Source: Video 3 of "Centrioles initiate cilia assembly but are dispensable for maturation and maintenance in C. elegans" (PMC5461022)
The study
The authors use fluorescence microscopy and electron tomography of worms at different developmental stages to ask what centrioles contribute to cilia in sensory neurons, concentrating on the amphids, the main sensory organ in the head.

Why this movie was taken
It provides a developmental reference for staging embryos and neurons. A live embryo expresses myristoylated GFP under the Pdyf-7 neuronal promoter, marking neurons including those of the amphids; no centriole or cilium marker is shown. Otherwise untreated, it is mounted on an agarose pad at room temperature (20-22°C). Left: single-plane DIC, showing overall embryo shape. Right: GFP in greyscale; the methods describe a maximum-intensity projection of a z stack with 0.6 µm steps, although the related figure legend says single plane. Images were taken every 5 min; the clock reads hours:minutes, 00:00 to 03:30. Part of a neighbouring embryo is visible at left. No scale is given.

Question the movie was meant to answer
How do the shape of the embryo and the shape and position of the labelled neurons change over this period of development?

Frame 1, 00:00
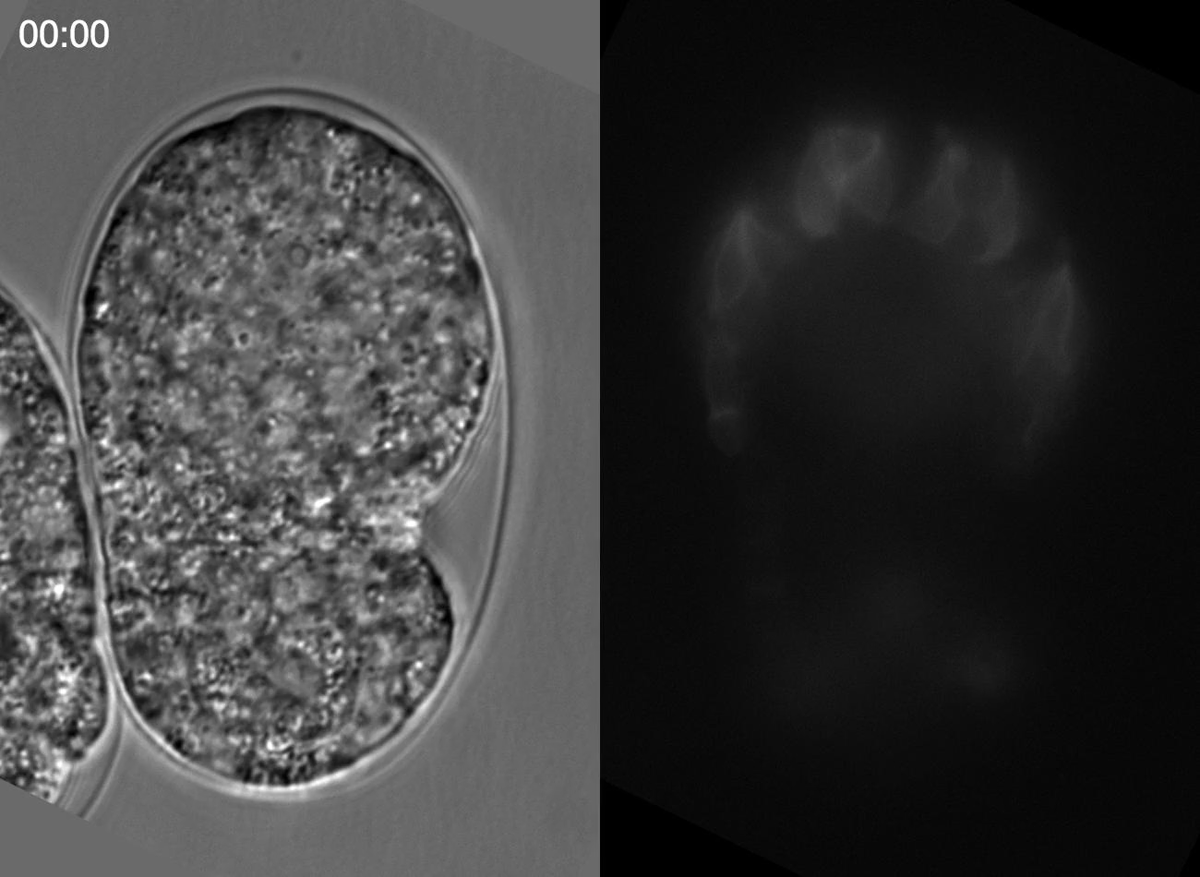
The system is a *C. elegans* embryo changing from a ball of cells into a worm inside a fixed eggshell, with its sensory neurons taking shape alongside. In this species, contractile epidermal cells and their circumferential actin bundles squeeze the body thinner and longer, so it must fold. Amphid neurons form dendrites that reach the nose, where cilia develop at the tips. Other work shows that their tips become anchored, partly through the matrix protein DYF-7, and that dendrites lengthen as tips and cell bodies move apart. With membranes marked by myristoylated GFP, the movie puts neuronal shape on the same clock as body shape; it cannot show centrioles or cilia.

The embryo is now around the comma stage: a broad head fills one end, and a ventral indentation separates it from a short tail bent beneath. Dyf-7 promoter-active cells already outline the head. On each side, a cluster tapers to a point aimed toward the nose, probably amphid neurons converging their tips, while two more groups sit at the front, probably other head sensory neurons. These cells are compact or wedge-shaped, with no long dendrites resolved. Weak tail signal may come from phasmid neurons. The dim GFP suggests expression began recently.

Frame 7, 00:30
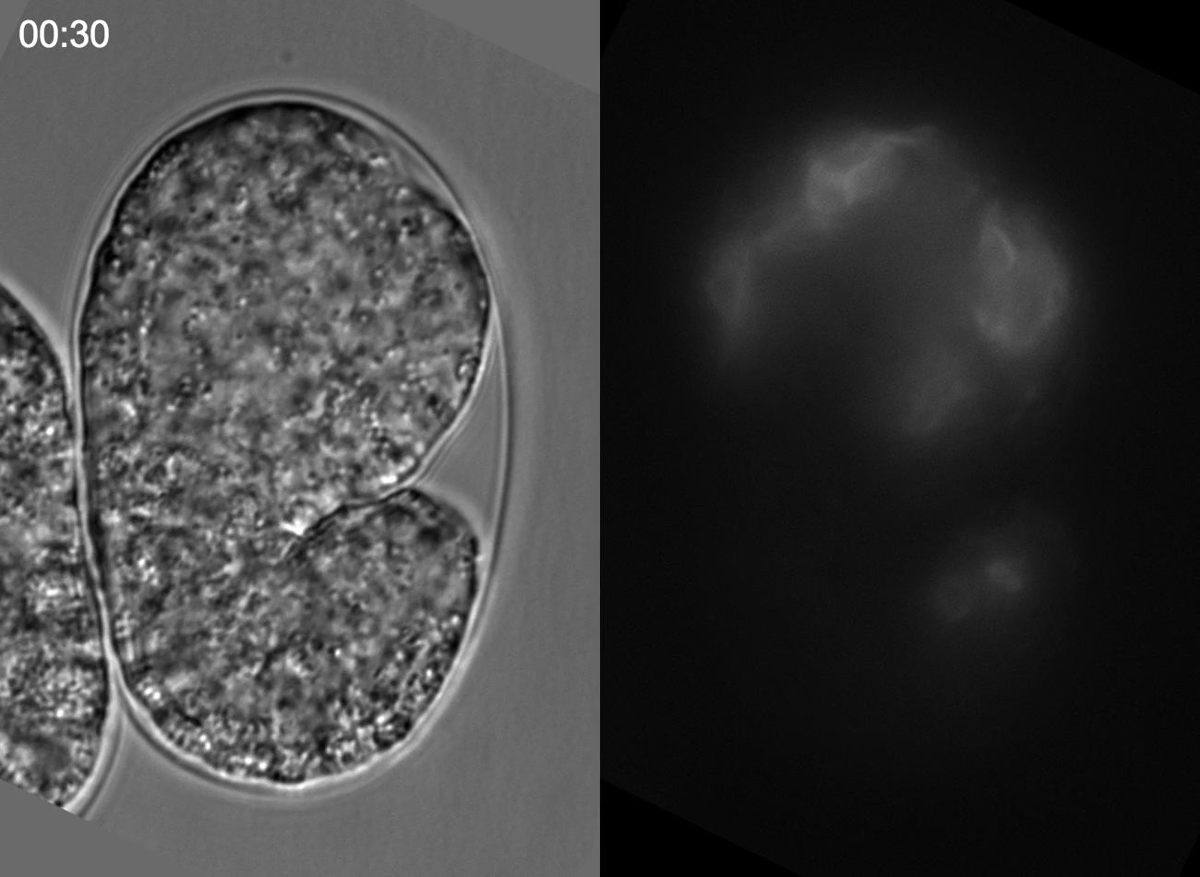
The embryo has gone from comma to about 1.5-fold as its epidermis, probably by actomyosin contraction, squeezes the body longer. The ventral fold cuts steadily inward until it reaches about mid-body, and the tail, held by the shell, is pushed forward beneath the head. The labelled tail cells, possibly phasmid neurons, travel forward with it.

In the head, the near-symmetric arch of Dyf-7 promoter-active cells has become lopsided. One flank forms a chain whose leading cells taper into a thin process toward the nose, while the other shows a rounded cluster with a fainter group behind it. The embryo probably rolled about its long axis as it began to fold, bringing left and right groups into different views, so this need not mean that neurons migrated. The taper fits early dendrite formation, but long dendrites are still not resolved. GFP is somewhat brighter, probably from continued expression, although overlap of cells in the new view could contribute.

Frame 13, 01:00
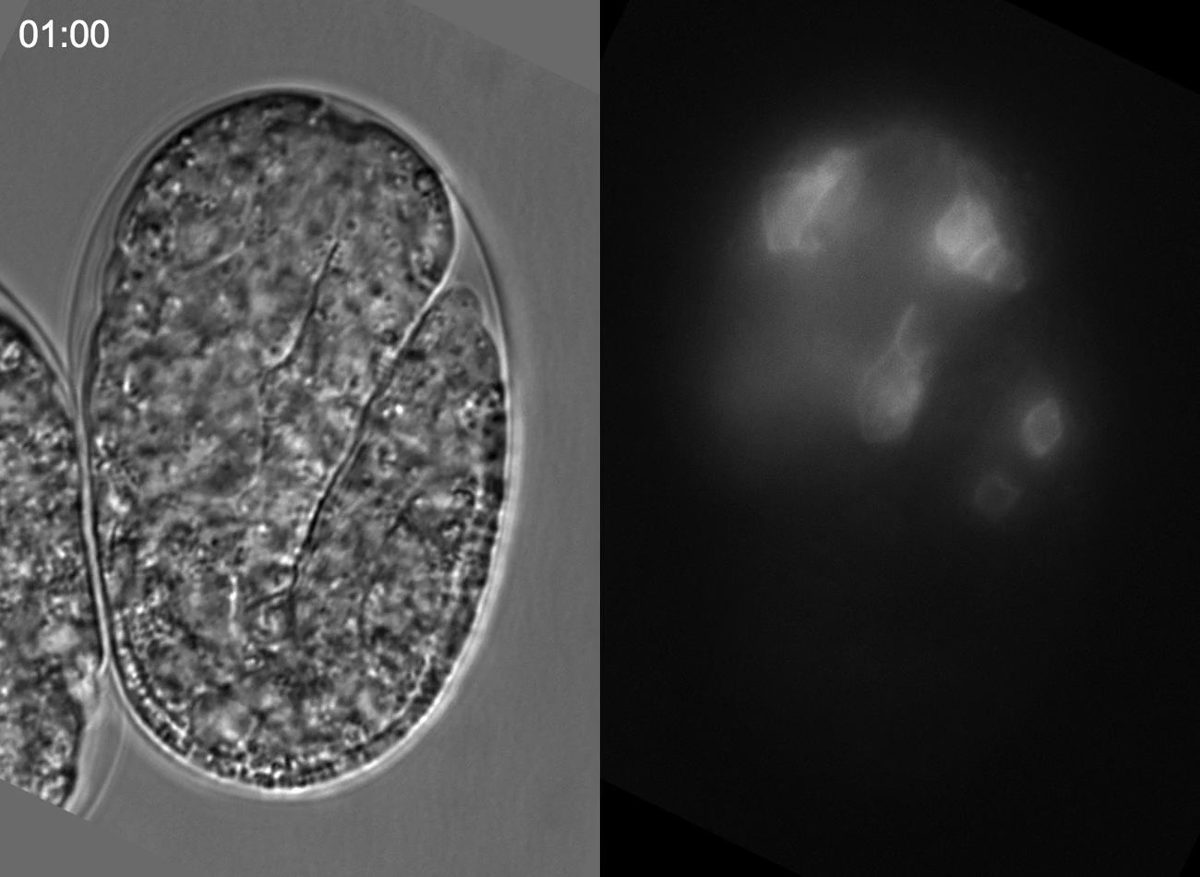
The embryo elongates past 1.5-fold to roughly 1.75-fold, with its tail tip now beside the head. The tail advances faster in the second half of the interval, consistent with sustained epidermal contraction. The two labelled tail cells ride along and one brightens, strengthening the case for continuing GFP expression. Fine lines appear along the midline inside the body, probably the lumen of the pharynx and gut as those epithelia mature.

In the head, the cluster behind the front groups, probably one amphid, sharpens from a faint patch into a teardrop. By now its front end narrows into a thin process toward the nose, the best candidate yet for a dendrite bundle. Its cell bodies hold roughly the same level meanwhile, so cell-body retreat from an anchored tip is not what shaped it here. Stationary cell bodies fit better the first phase known from other work, in which the migrating epidermis carries amphid tips forward to the nose (PMC6400498). The tip itself is not resolved, and sharper focus could also expose a process already there. A diffuse glow on the opposite side is probably its partner, out of focus. The earlier taper at the nose belongs to a front group, so it was weaker evidence for amphid dendrites than I suggested.

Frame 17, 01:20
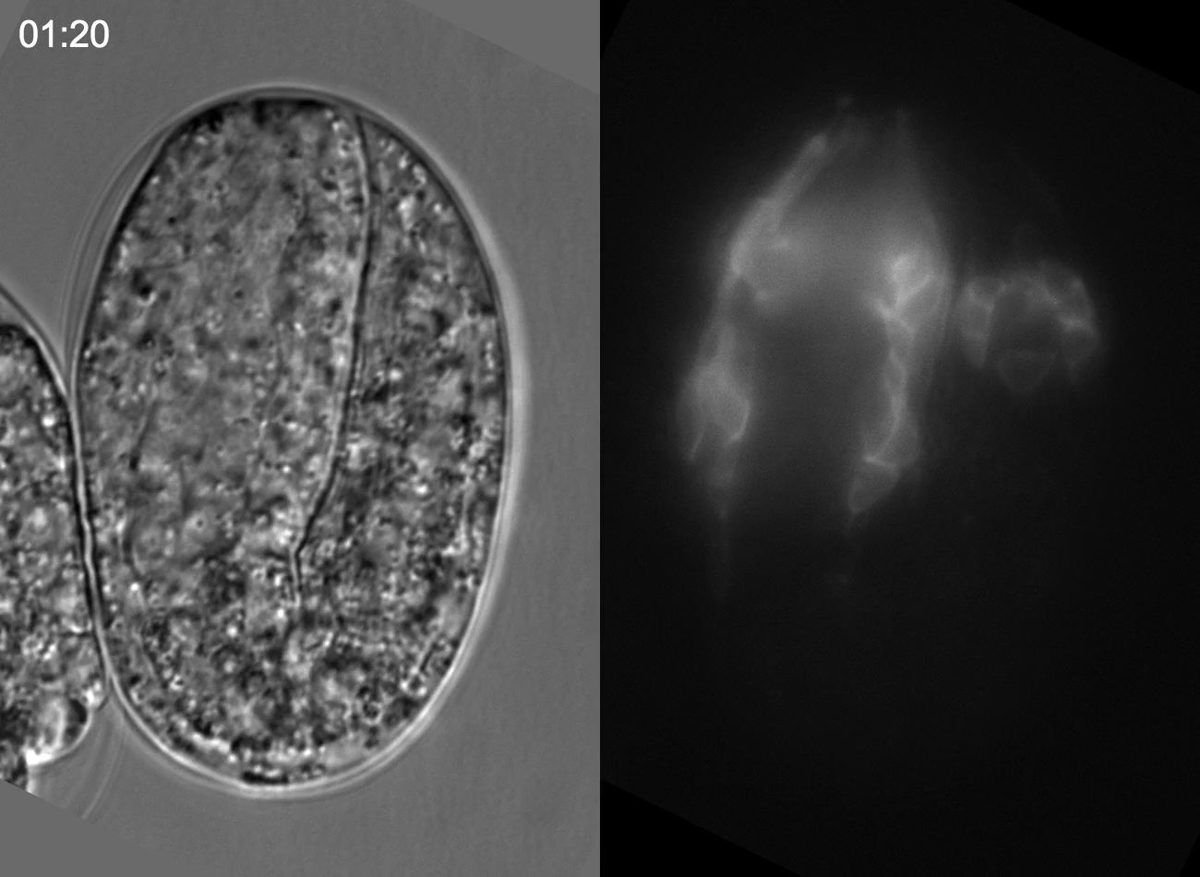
The embryo reaches about two-fold, its tail sliding past the head to the front of the shell. Most of this advance comes mid-interval and slows as the tail meets the shell. Until 01:00 the labelled cells had only drifted smoothly, but from 01:05 they change arrangement and outline between successive time points. So sudden a change marks the onset of rolling, probably from the first muscle twitches, which other work places near 1.7- to 1.8-fold (PMC11189629). By the end the view shows both flanks: paired chains of neurons frame the head, and an arch of several labelled cells spans the tail. The tail therefore has more than the two cells I counted earlier, and its paired layout fits left and right phasmid neurons.

The rear head clusters, probably the two amphids, now lie somewhat farther from the nose, while thin labelled processes extend forward to near it. That fits dendrites stretching behind anchored tips as the head lengthens, but amphid dendrites cannot be separated from those of the front groups, and rolling contributes to the apparent change. Faint strands trailing behind the clusters could be axons or out-of-focus cells.

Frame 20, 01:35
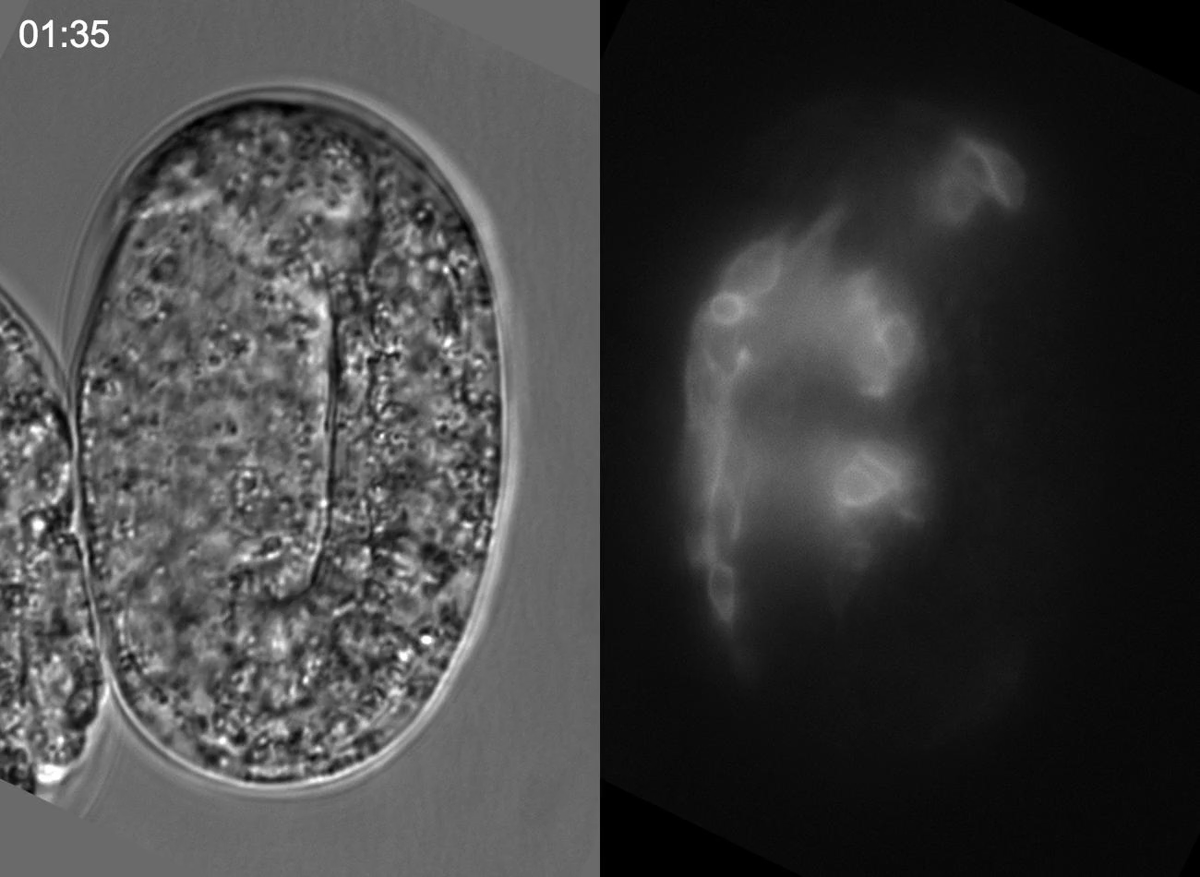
The embryo lengthens beyond two-fold, and with no free space left at the front of the shell, its tail begins to curl around the nose. The advance is not smooth: at 01:25 the head leans over the tail tip, which slips back from the front before moving forward again. The labelled tail cells end in the front of the shell, having travelled there from beside the head, while the front head groups retreat from it. Continued elongation probably sets the overall direction, and muscle twitching the reversal. The neurons change arrangement and sharpness at every time point, which strengthens the case for rolling and for twitching.

Thin processes from the front head groups converge toward the nose midway, then only a short one remains in view, so its apparent loss is more likely a change of view than retraction. One flank ends as a chain of cells joined by long strands, the other as two separate clusters. The probable amphid cluster now sits farther back, but the nose has retreated too, so this shift alone does not show further dendrite stretching. A short projection from that cluster's rear could be an early axon or a neighbouring cell's edge.

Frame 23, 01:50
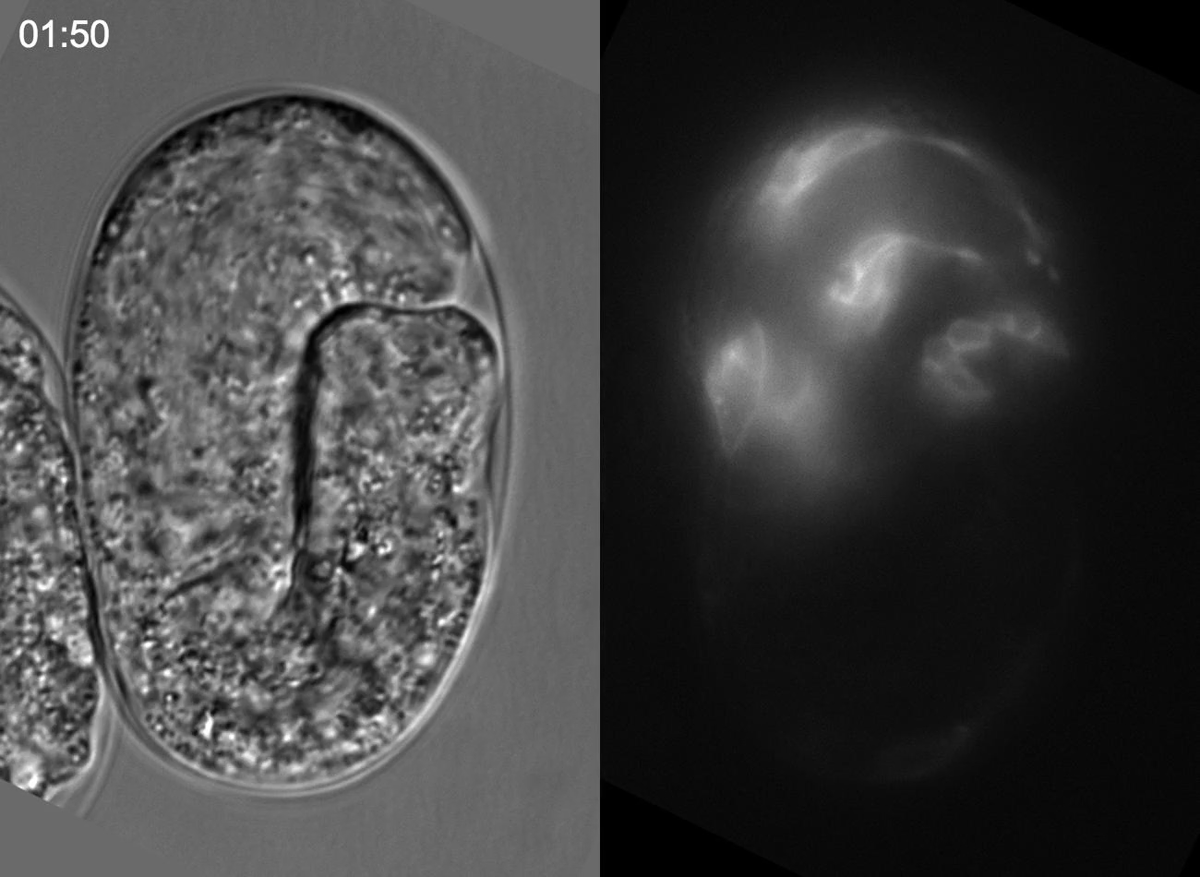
The embryo now moves as well as lengthens: within the last five minutes its head arches over to press the nose against the tail tip. The labelled tail cells, at the front of the shell until then, are displaced rearward, reversing the earlier tail-first curl. So abrupt a reversal points to body-wall muscle contraction. In other work, embryos lacking essential muscle genes arrest at two-fold (PMC9448323), so from here elongation probably needs muscle as well as epidermal contraction.

The bend brings the front head groups into side view, and two thin dendrite-like processes follow the curved head toward the nose, the outer ending in small bright spots. Finer strands ran forward five minutes earlier, so the processes were probably already long and became easier to see. That they span the gap while cell bodies stay well back supports dendrites stretched from anchored tips, but the spots cannot be identified as cilia.

The rear group tapers backward and shows no resolved forward process, so my amphid assignment is now less secure; the front groups may include amphid neurons. A faint labelled outline with a long strand lies along the outer side of the mid-body, well away from the tail cells, probably an unidentified trunk cell.

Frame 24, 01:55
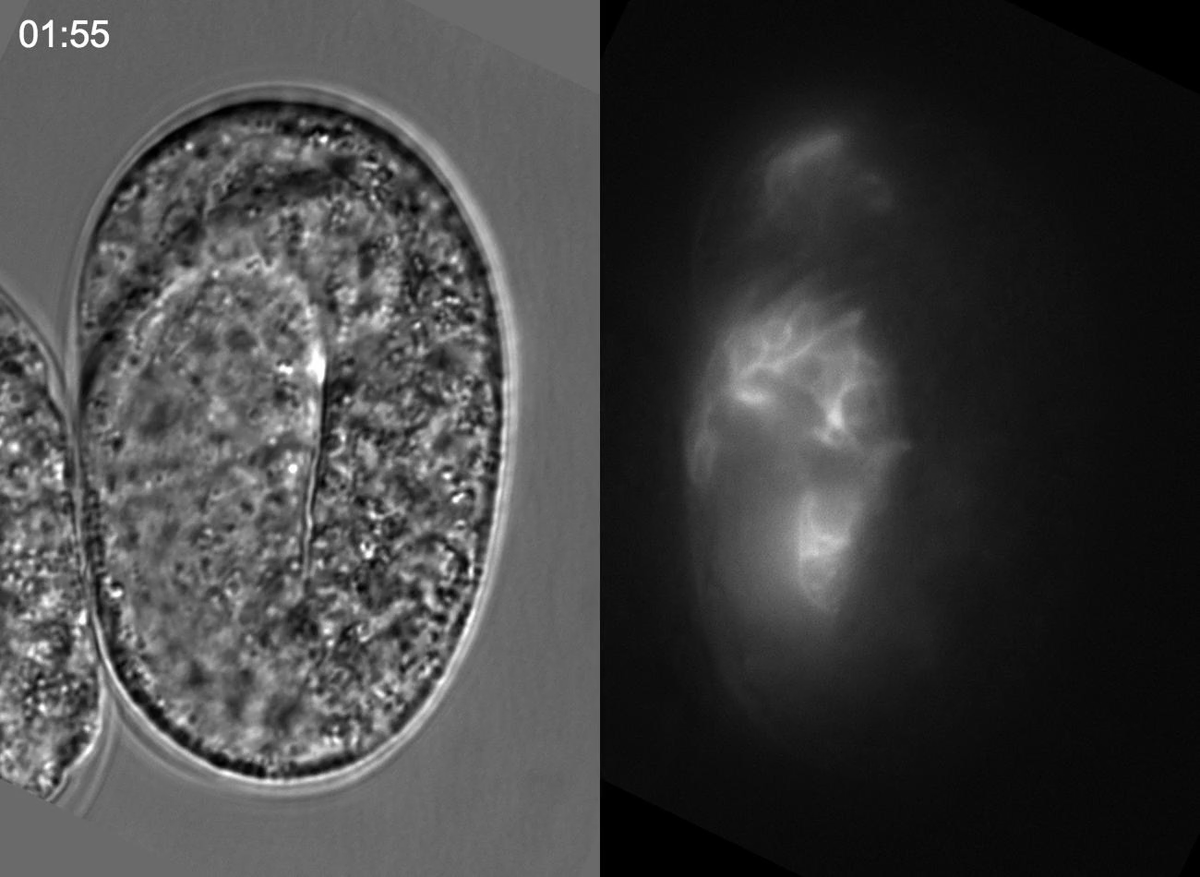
The embryo undoes its bend within five minutes: the head pulls back from the front of the shell, and the tail again curls across the nose. The labelled tail cells move from below the nose to the front of the shell. A back-and-forth swing this quick strengthens the case for body-wall muscle contraction, since epidermal squeezing alone should lengthen the body in one direction. Any net elongation is hard to separate from the change in posture.

In the head, the front groups now lie side by side just behind the rounded nose, probably because the body also rolled. Short, fine strands fan forward from them, fitting dendrites seen foreshortened or overlapping, though some may be membrane outlines of packed cells. The long processes seen before are no longer resolved, and retraction of both is less likely than the new view. A rear cluster still tapers backward, perhaps into an early axon. The dimmer tail signal probably means those cells left focus.

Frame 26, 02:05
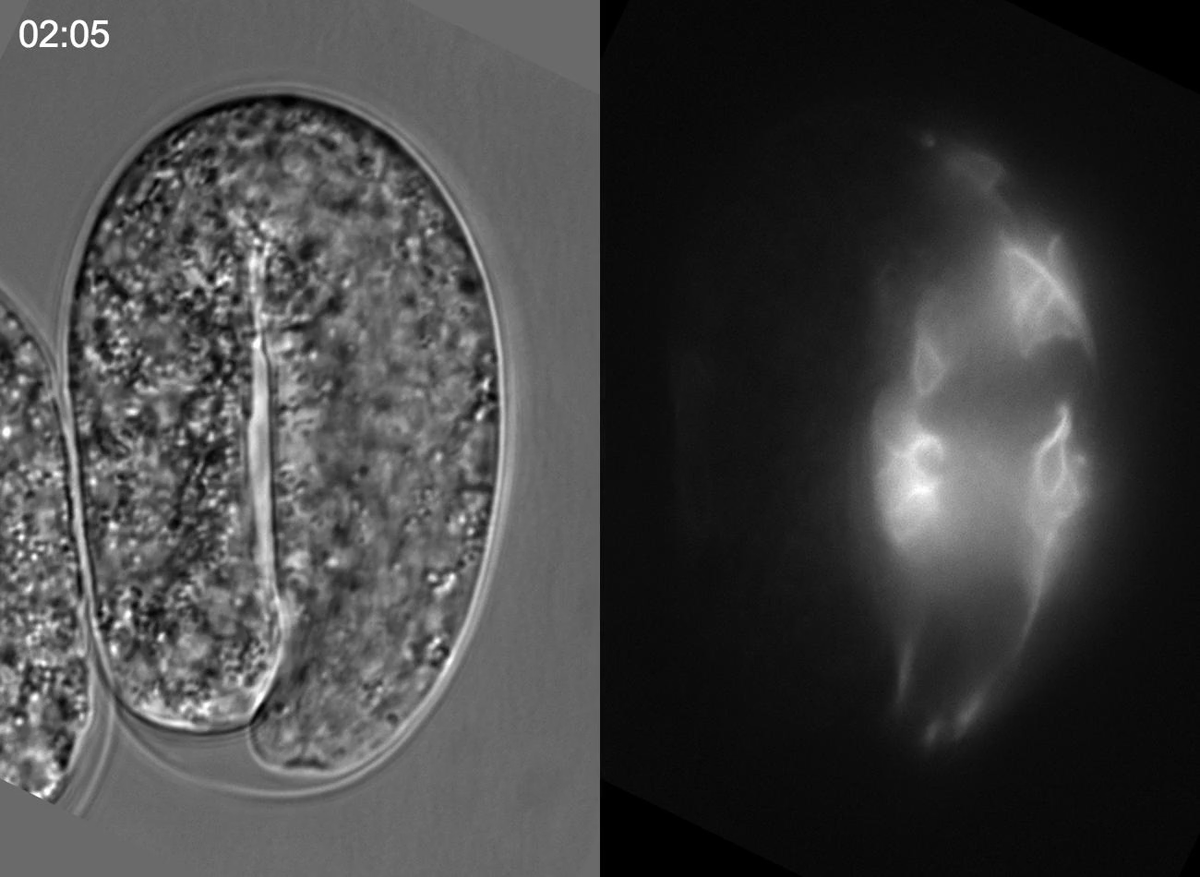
The embryo has turned around inside its shell: the head, recognizable by its smoother texture, now points toward the opposite end, where a small notch probably marks the mouth. At 02:00 the nose still faces the tail, so most of this reversal happens within the next five minutes. That is far too fast for epidermal squeezing, and probably reflects body-wall muscle contractions. The body keeps the same direction of curl as before, so it may have slid half-way around its own loop rather than flipped over, although paired flips between time points cannot be excluded.

The new posture gives the clearest view yet of dendrites. Paired neuron clusters flank the head; one sends a nearly continuous process along the flank to the nose, while a fainter segment runs forward on the other side, and bright spots lie at the tip. This strengthens the case for long dendrites with anchored tips, and for amphid neurons among these paired groups, although other sensory neurons may contribute. They were probably foreshortened before, so five minutes of rapid growth is unlikely. More labelled cells lie behind, but the tail neurons can no longer be identified confidently.

